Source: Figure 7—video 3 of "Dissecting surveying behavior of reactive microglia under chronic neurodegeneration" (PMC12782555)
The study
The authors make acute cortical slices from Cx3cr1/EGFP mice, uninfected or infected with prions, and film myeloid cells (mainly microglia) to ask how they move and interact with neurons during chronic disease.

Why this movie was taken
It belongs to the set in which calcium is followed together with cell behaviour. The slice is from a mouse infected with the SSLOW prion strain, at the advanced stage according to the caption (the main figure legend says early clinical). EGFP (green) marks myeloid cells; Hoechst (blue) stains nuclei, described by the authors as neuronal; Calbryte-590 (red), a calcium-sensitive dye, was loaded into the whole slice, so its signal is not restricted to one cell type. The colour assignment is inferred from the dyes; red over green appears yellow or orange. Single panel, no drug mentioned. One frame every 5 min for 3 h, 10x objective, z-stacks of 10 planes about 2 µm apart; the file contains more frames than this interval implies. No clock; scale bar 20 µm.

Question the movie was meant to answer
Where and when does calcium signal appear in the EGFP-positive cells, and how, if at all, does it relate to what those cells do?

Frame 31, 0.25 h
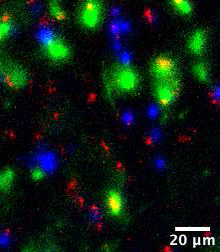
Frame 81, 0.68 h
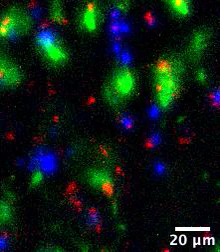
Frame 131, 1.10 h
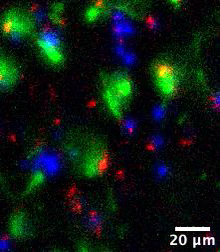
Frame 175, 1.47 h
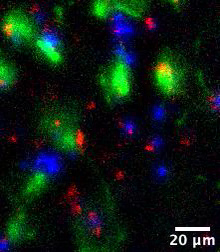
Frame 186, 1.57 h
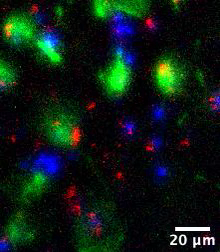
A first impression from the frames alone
A microglia appears to creep around one nucleus without letting go, changing sides over about two hours. Frames: at 0.25 h the EGFP body lies on the side of the nucleus facing the central microglia. By about 1.0-1.5 h it is a straight bar along the lower-left edge, and by 2.4-3.0 h a compact body on the opposite side. The nucleus shifts only a few micrometres. The notes describe growing overlap but not this change of side. Established: microglia in prion disease partly encircle neurons. Inference: sliding along one soma could explain why partial encirclement is common, since the cell may scan the perimeter rather than close around it. Movement over or under the nucleus, or a nucleus belonging to the microglia, remains possible.

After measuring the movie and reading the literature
One microglia changes sides on one nucleus
In a prion-infected brain slice one microglia-like cell (1 of 12 lasting contacts measured) ends up on the other side of the nucleus it was next to, but it closes in and passes close to the nucleus's centre in the flat image, so circling around it is not shown.

What cannot be tested comes first. The movie is one plane made from a 20 µm stack at 10x, so moving around, over and under a nucleus look alike. There is no neuronal membrane label, and no uninfected movie was opened.

What is seen concerns one cell and one nucleus. From 0.25 h, the first usable point, an EGFP body lying 9.7 µm to the lower right of a Hoechst nucleus becomes a bar along its lower-left edge and then a more compact body on its left, half overlapping it. EGFP bordering the nucleus turns -132 degrees by a ring measure that needs no outline.

The description needs two corrections. First, the colour channels are not registered to each other. At frame 121 all nuclei jump about 3 pixels right, red landmarks about 2, and EGFP not at all, faking 14-18 degrees of a step at 1.0 h. The total turn survives: -138 degrees with that jump removed. Figure 7 video 1 has no comparable jump. Which side of the jump is aligned is unknown. Second, the cell does not creep steadily. It is almost still from 1.0 to 2.0 h, and about 80 degrees of turning falls within the next 25 minutes.

Geometry favours passing over circling. The distance to the nuclear centre falls from 9.7 to about 3 µm and the path's chord runs about 1 µm from that centre, where a short move gives a large angle. Against this, the turn is mostly one-directional and the summed path (21 µm) exceeds the chord (14 µm). Late angles are also weakly defined, because EGFP then borders 200 degrees or more of the perimeter. I put passing with partial envelopment at about 60%, and true sliding along the edge at about 20%.

The nucleus is probably not the cell's own: overlap is 0.08 at 0.25 h and most EGFP bodies show little Hoechst, although a few show more. Its neuronal identity is the authors' assumption.

Eleven other lasting contacts in three movies gave a median turn of 21 degrees; ten turned 66 degrees or less and one of 116 is an ambiguous arrival. Repetition is not established, and the idea that perimeter scanning explains partial encirclement is untested.

The source paper already reports prolonged contact and reversible envelopment, and Figures 4, 5 and 7 show cells reshaping on a soma. Left as new is one measured change of side, in projection.

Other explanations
(1) True sliding along the soma's edge, about 20%. For: one-directional ring turn of 130-140 deg with uninterrupted proximity. Against: radius falls and the chord runs close to the nuclear centre; no clear repeat in 11 other contacts. The deciding test, depth in the original z-stacks, cannot be run; a 20 µm stack at 10x shown as one plane does not separate over, under and around (inference).

(2) Channel registration or drift as the whole cause, about 5%. For: field-wide blue/red jump at frame 121 and unequal early drift. Against: the total turn survives correction (-138 deg) and no comparable jump accompanies the 2.0-2.4 h move. Which side of frame 121 is correctly aligned is unknown.

(3) The nucleus belongs to the microglia, about 8%. For: late overlap about 0.5, and a few other EGFP bodies reach Hoechst values of 100-150. Against: overlap 0 in the first three (mis-registered) time points and 0.08 at 0.25 h; most other EGFP bodies read about 20-70 against about 240 here.

(4) The neighbouring upper-left EGFP cell supplies the late signal, about 3%. For: at low threshold the two merge (720-880 px). Against: the high-threshold body stays continuous and separate, and the cell-restricted ring gives the same turn.

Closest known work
Nearest: PMC12782555, the source (opened). Same: prolonged single-soma contact and reversible envelopment in infected slices. Left as new: only the measured change of side on one nucleus by one cell, in projection. PMC11601909 (opened, passages): fixed tissue, most enveloped neurons partly encircled, under 1% completely; no dynamics. PMC13365027 (opened, passages): mobile microglia in aged slices, no increased envelopment in fixed tissue. PMC3398896 (opened, passages): microglia migrating to and phagocytosing NMDA-injured neurons in slice culture; no perimeter scanning in the passages returned. PMC12157537 (preprint of the source) and PMC4916329: search hits, not opened.

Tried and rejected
Drift as the whole cause: rejected, the turn survives correction. My earlier idea that the blue jump inflates the total turn: wrong, it only fakes a step at 1.0 h. Absolute registration from bleed-through: failed, offsets at the search limit or weak correlations. Own nucleus and neighbour signal: disfavoured. One comparison script failed and was rerun. In Fig 4 video 6 one tracked nucleus is dim at the start, so its value is uncertain. The screen found the visible target in the main movie, so it detects the known case.

